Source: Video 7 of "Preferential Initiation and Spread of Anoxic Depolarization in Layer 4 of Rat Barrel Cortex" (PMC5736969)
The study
The authors deprive living 400 µm slices of barrel cortex from 16–23-day-old Wistar rats of oxygen and glucose (OGD, mimicking ischemia) and study anoxic depolarization (AD), a collective depolarization of neurons, across the cortical layers.

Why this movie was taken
It is one of three surgical-cut experiments (above, below or through layer 4). The caption says this cut goes through L4; in the frames it lies between the printed L2/3 and L4 heights, but the slice is curved. No dye or genetic marker is used. Left: optical intrinsic signal (OIS), from 775 nm light transmitted through the slice, in greyscale; AD is detected as a change in transmittance. Right: same field, "AD Front", the first derivative of the OIS in false colour (blue low, red high); speckle outside the tissue is not signal from the slice. L2/3, L4 and L5/6 are labelled between panels. The printed clock runs 0–60 s, about 1 s per frame, 5× playback; its zero is not stated to be OGD onset. No scale bar.

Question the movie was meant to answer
With L4 cut, does AD appear in the layers above and below the cut, and if so where, when and along what path?

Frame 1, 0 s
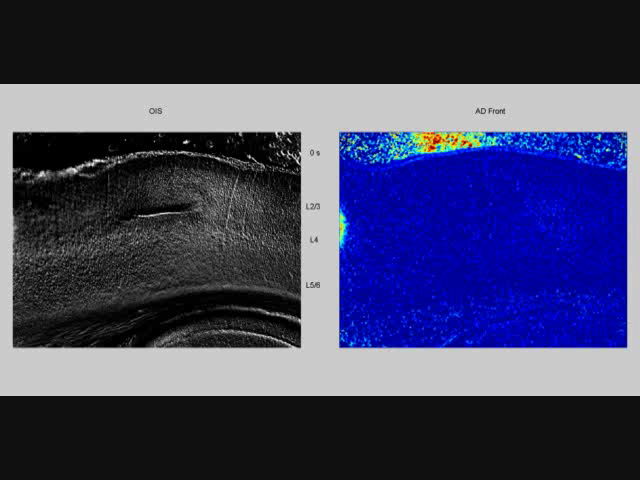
This is a living slice of rat barrel cortex, its layers stacked from the pial edge down through L2/3, L4 and L5/6 to the curved fibre bands of the white matter, with probably hippocampus beneath. Normally, L4 neurons receive thalamic input and drive L2/3, while ATP-powered Na⁺/K⁺ pumps maintain every cell's ion gradients. Without oxygen and glucose, ATP falls and the pumps fail. In other work, extracellular K⁺ and glutamate then rise, neighbouring neurons lose their membrane potential together, and water entry swells cells and dendrites, changing how the tissue transmits light. That optical change stands in for AD here; voltage is not measured, though in similar slices the transparency peak coincides with peak depolarization [PMC10034194].

The knife has opened a short slit roughly parallel to the pia, around the L2/3–L4 border, severing vertical connections locally but leaving cortex continuous beyond both its ends. The experiment asks whether AD still reaches the tissue on either side, and whether it crosses the slit, goes around it or starts separately.

Most of the cortex is still optically steady, including the strips directly above and below the cut. At one lateral edge of the field, however, a small mid-depth patch, near L4, is already changing quickly. AD is probably under way there, either arriving from outside the view or starting locally; one frame cannot tell which. A much fainter, diffuse change lies just beyond the cut's far end, where cells may be starting to lose ion balance without yet firing AD.

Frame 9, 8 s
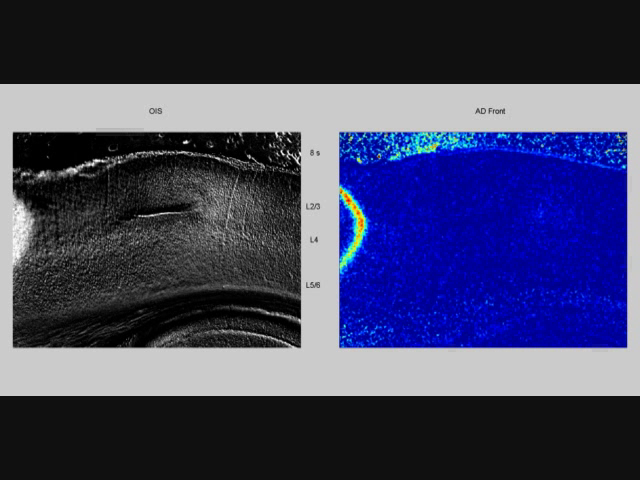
AD is now spreading as a wave: the patch near L4 has grown steadily into a bowed front moving along the cortex toward the cut. Its leading point lies between L2/3 and L4, while its arms widen toward the pia and the deep layers. Cells at the front are probably losing their ion gradients and releasing K⁺, which pushes oxygen-starved neighbours past their own threshold, so the event renews itself step by step. Glutamate may add to this, but AD in most grey matter does not need its receptors [PMC4011844].

Behind the front, the tissue transmits more light and stays bright, yet its rate of change falls back to baseline. Each site therefore makes its main optical shift within a few seconds and has held it so far, as expected if swelling persists. The change is weaker along the deeper arm, suggesting a smaller or slower response there.

The front has not reached the slit, and the strips above and below it stay steady. Just beyond the cut's far end, however, the diffuse change at slit depth has continued since the start, and the tissue is brightening slowly but without a sharp front. Cells there are probably swelling gradually as their pumps fail, still short of AD. The first wave's origin remains unresolved, at or beyond the edge of view.

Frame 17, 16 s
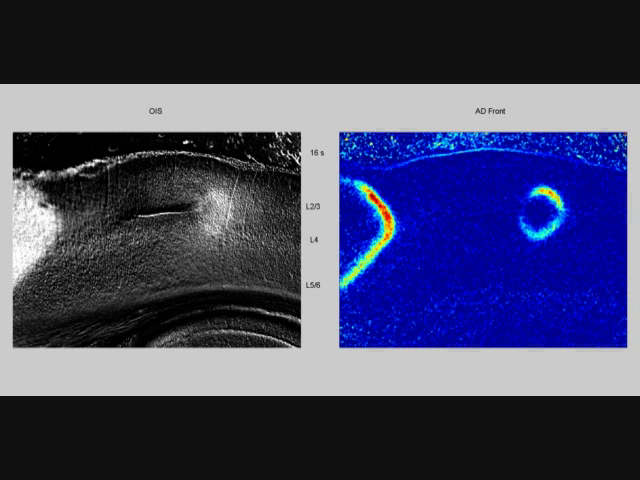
A second AD has ignited in cortex just past the far end of the cut, at about the slit's own depth near the L2/3–L4 border. The slowly brightening patch there sharpened into a spot at about 9–10 s, then opened into an expanding ring around tissue that now transmits more light. Roughly a third of that site's rise came before the ring, so cells probably swelled gradually until a small group passed threshold. The cortex beside the slit, between this ring and the first wave, stayed steady, so the first wave did not carry AD there.

Why there is open. Mid-depth cells may be especially vulnerable: uncut slices in the same study also ignite near L4 after a slow local brightening, so injury is not required. The wounded slit end could still have added K⁺ and helped choose the spot. The ring is strongest toward the pia and weakest toward the slit, where damaged tissue may respond less.

Meanwhile the first wave advances at a similar pace, its pial arm still stronger than its deep one. Mid-depth cortex just ahead of its tip is also brightening slowly, so those cells are probably already failing before the front reaches them. Neither front has yet swept the tissue directly above or below the cut.

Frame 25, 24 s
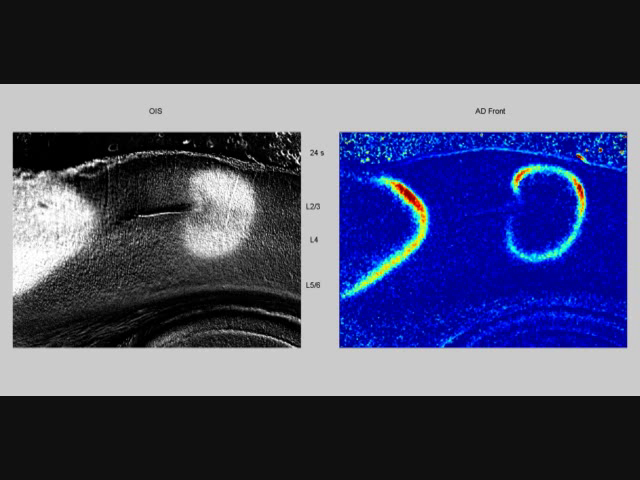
The second AD is now wrapping around the end of the cut, its ring opening into a horseshoe with one limb in L2/3 above the slit and another in the deeper cortex below. Cells at the slit tip show little change, leaving a notch in the brightened tissue, so the front isn't crossing the slit. Each limb probably advances through intact tissue on its own side, while the injured margin has few cells able to respond or is interrupted by the gap. Both limbs trace back to one onset beyond the cut, so neither layer needed a separate ignition.

The response stays strongest in L2/3 but weakens where the ring nears the pia, perhaps because L1 has few neuronal cell bodies. The deep side remains weak.

The first wave's mid-depth tip has pulled ahead, gaining nearly twice as much ground in these 8 s as the ring's outer edge. Depth alone does not explain this, because the ring's slower outer edge runs at a similar depth. The tissue ahead of the tip was already brightening slowly, so its cells may have been closer to threshold. The tip has not reached the cut, and quiet cortex beside the slit still separates the two waves.

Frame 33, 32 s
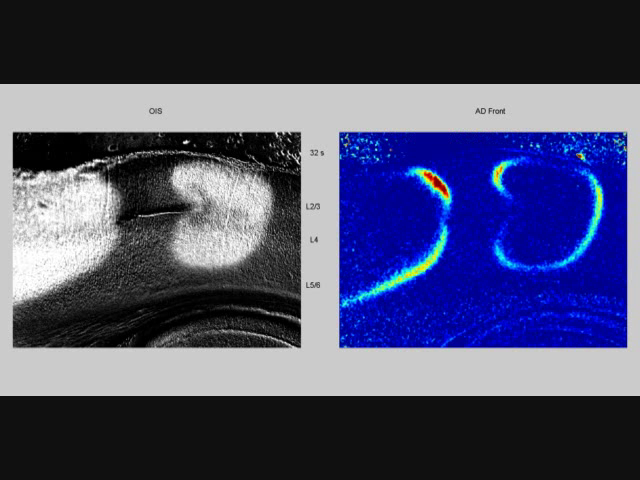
The first wave has now met the near end of the cut, and the slit splits its leading edge. The mid-depth tip has lost its lead and blunted, and its rate of change is faint at slit height. Stronger fronts continue in L2/3 above and in the deeper cortex below, leaving a small notch of unresponsive tissue at the slit tip. The far tip shows a similar notch, so damaged or severed tissue probably fails to renew the wave, while intact cells on each side do.

Beyond the cut, both limbs of the second AD are moving back along the slit, the L2/3 limb about one and a half times as fast as the deep one. L2/3 can therefore carry AD with the L4 path beneath it interrupted. The ring's pial edge has almost stopped, having reached the pial margin. Toward the white matter the deepest edges of both waves are slowing, gaining only about half the ground of the previous 8 s, probably because depolarizing neurons become scarcer there.

The waves now close in from opposite sides, above and below the cut, but quiet cortex still separates them.

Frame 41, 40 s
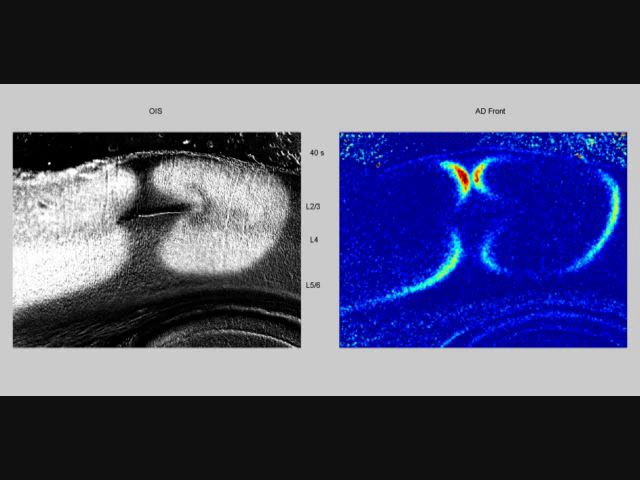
The two ADs are about to meet in L2/3 above the cut, where over the past 8 s both fronts have covered about one and a half times the distance of their counterparts below it. Only a narrow strip of unchanged L2/3 remains, and the fronts on either side of it show the fastest optical change in the field. With L4 severed beneath it, L2/3 is moving AD at least as fast as the ring's outer edge moves through uncut cortex, so it doesn't need vertical drive from L4 to sustain the wave. Denser neurons or stronger local K⁺ release could favour L2/3. In the companion slice cut below L4, the superficial front also runs ahead of the deep one.

Below the cut a wider quiet gap persists, and the ring's lowest edge has almost stopped advancing toward the white matter. Both L2/3 fronts lag beside the slit, leaving a dark wedge, and no brightening has passed through it. Cells there may be damaged or may only be responding late.

Away from the cut, cortex above about L4 has begun to dim slightly after its peak, whereas deeper cortex has not. The superficial cells may be losing some of their swelling, or their dendrites may be starting to bead, which in other work scatters light [PMC3137632].

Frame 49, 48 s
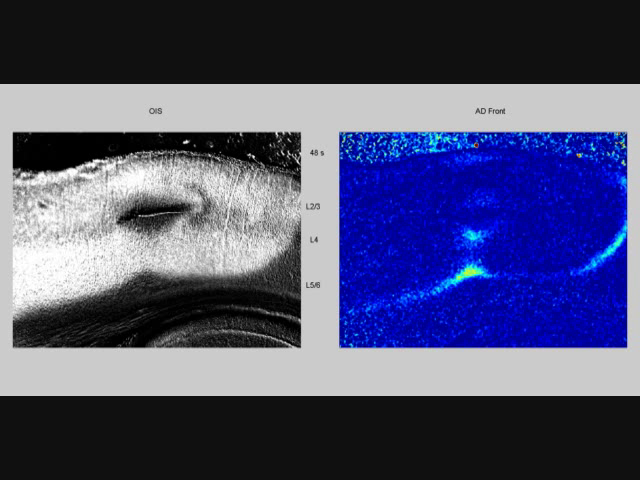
The two ADs have collided and extinguished each other on both sides of the cut, first in L2/3 at about 41 s and about 3 s later in the deeper cortex. Neither wave re-emerges in the other's territory. Cells there have probably already spent their ion gradients and cannot fire the event again. That territory stays far brighter than at the start, though superficial and mid-depth cortex flanking the cut has now lost about a tenth or more of its rise, while deep cortex holds.

The rate of optical change peaked where the L2/3 fronts merged, perhaps because K⁺ arrived from both sides. The remnants then moved apart, toward the pia and toward the slit, and faded. Below the cut, one remnant is weakening toward the slit while another still fills the cusp facing the white matter.

The dark wedges have shrunk to a rim around the slit, so many cells beside the cut were responding late rather than dead. Their brightening is gradual, without the sharp front seen elsewhere, as expected if injured tissue is reached by K⁺ spreading from its neighbours. AD has therefore invaded both sides by going around the cut's ends. The second wave's outer front is now leaving the view.

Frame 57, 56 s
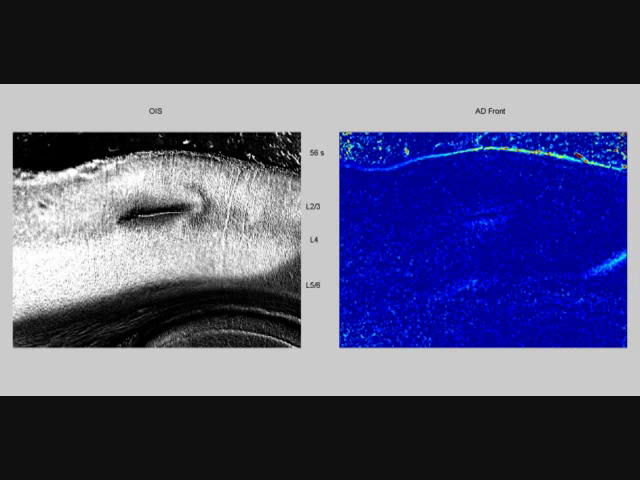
AD is burning out across the visible cortex. The tissue on both sides of the cut remains far brighter than before AD, consistent with lasting swelling while energy supply stays off. It does not all hold its peak, however: L2/3 and cortex down to about L4, to either side of the slit, have lost roughly 10–16% of their rise, while deep cortex has lost almost none. In other work such dimming follows AD when dendrites bead and scatter light [PMC4011844], but partial loss of swelling could look the same.

Below the cut, the collision remnants are dying away. One has crept up to the slit's deep margin and faded to a streak, narrowing the dark rim there, which supports late-responding cells. It does not re-emerge in L2/3. The other has filled in the cusp and is fading at the deep border, where sparser neurons probably cannot renew the wave.

The second wave's deep outer arm is the one clear front left, still advancing obliquely into a remaining corner of deep cortex as it leaves view. The flickering pial line is probably slight tissue movement, not a new AD.

Thus cutting around L4 did not protect either side. Because both waves first appeared beyond the slit, however, this slice cannot show whether L4 is needed to start AD.

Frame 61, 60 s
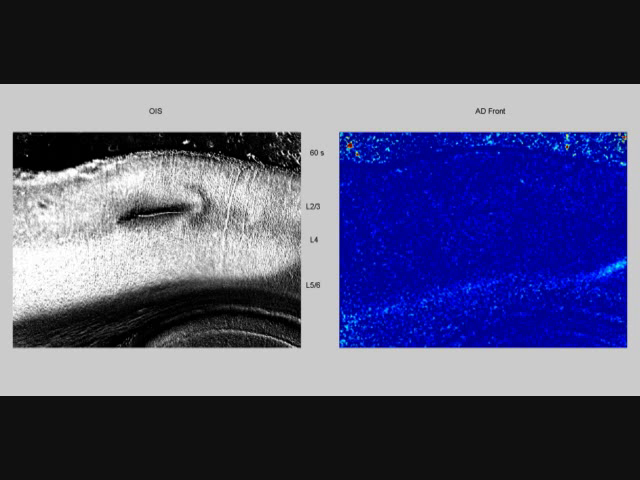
AD is nearly over in the visible cortex: most tissue that could respond has done so and remains much brighter than at the start on both sides of the cut. This fits swelling that largely persists without ATP, though four seconds say little about permanence.

The second wave's deep outer arm still survives, no weaker than 4 s ago and still advancing slowly toward the white matter as the last corner of deep cortex brightens. Its rate of change is well below what the same front showed higher up, so deep neurons probably renew it with a smaller or slower response.

The remnant beneath the slit has faded almost to background without crossing. Yet the dark rim on both sides of the slit is still brightening slowly in these last frames, while deep cortex well away from the cut is flat. Some of these cells are therefore still swelling, probably late AD in injured tissue; only the darkest core may be dead, or its swelling may simply scatter light differently. The faint band along the deep border comes and goes between frames, so I don't read it as a new front. The pial line vanished within a second, supporting movement rather than AD.

Intact cortex beyond the slit's ends therefore sufficed for AD to invade both sides.

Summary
Without oxygen and glucose, ATP-powered ion pumps fail. In other work, K⁺ and glutamate then accumulate, and depolarizing neurons recruit their neighbours while cells swell. Here only transmitted light reports this AD.

At 0 s, one AD was already present at mid-depth at the edge of view, so its origin is unknown. It became a front approaching the cut. A second, separate AD ignited at about 9–10 s just beyond the cut's far end, after slow brightening there, and by 16 s was an open ring. From 24 s the ring wrapped around that end; by 32 s the first wave had split at the near end. Along the slit, L2/3 fronts moved about one and a half times as fast as deep ones. The fronts merged above the cut at about 41 s and below it about 3 s later, and neither entered the other's territory, probably because those cells had already spent their ion gradients. By 60 s only a weak deep arm and slow brightening at the slit margins remained. The tissue stays far brighter than at the start, but superficial and mid-depth cortex flanking the cut partly dims.

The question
Yes, AD appears on both sides of the cut. It starts in neither strip directly above or below, but invades both from intact cortex beyond the cut's ends. The second wave sends a limb along each side (24–32 s), the first wave passes both sides of the near tip (32 s), and they meet first in L2/3, then below (about 41–44 s). No front crosses the slit through 60 s.

The movie answers presence, path and relative timing clearly. It answers L4's role only partly: local L4 continuity is not needed for L2/3 to carry AD, but L4 beyond the slit was intact, the cut's exact depth is uncertain, and OGD onset isn't marked.

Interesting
1. The second site prepares before it ignites. It brightens steadily from 0 s, completing about a third of its rise before the sharp ring. Mid-depth cortex ahead of the first wave also brightens early, while the strips beside the slit do not. Cells may lose ion balance slowly until a patch reaches threshold. I am sure of the change, not of its cause. Uncut slices from the same study show a similar slow rise at their ignition sites near L4, so injury is not required. Longer pre-AD recording with K⁺ electrodes would test this.

2. Cortex above about L4, to either side of the slit, loses roughly 10–16% of its rise, while deep cortex stays bright, with a fairly sharp boundary near L4 (40, 48 and 60 s). Dendritic beading, which scatters light [PMC4011844; PMC3137632], may follow swelling sooner there, or swelling may partly reverse. I am fairly sure of the pattern here, unsure of the cause; in uncut companion slices dimming is strongest in a band under the pia, so the L4 boundary may not be general. Two-photon imaging of labelled dendrites in each layer would test it.

3. The rim around the cut brightens late, slowly and without a sharp front, and is still brightening at 60 s. In the companion slice with a shallower cut, tissue above the cut likewise brightens slowly, over more than a minute. Injured cells may be depolarizing gradually as K⁺ seeps in, around a darkest core that may be dead. I am confident of the slow rise only; voltage recordings and a viability stain would separate these explanations.

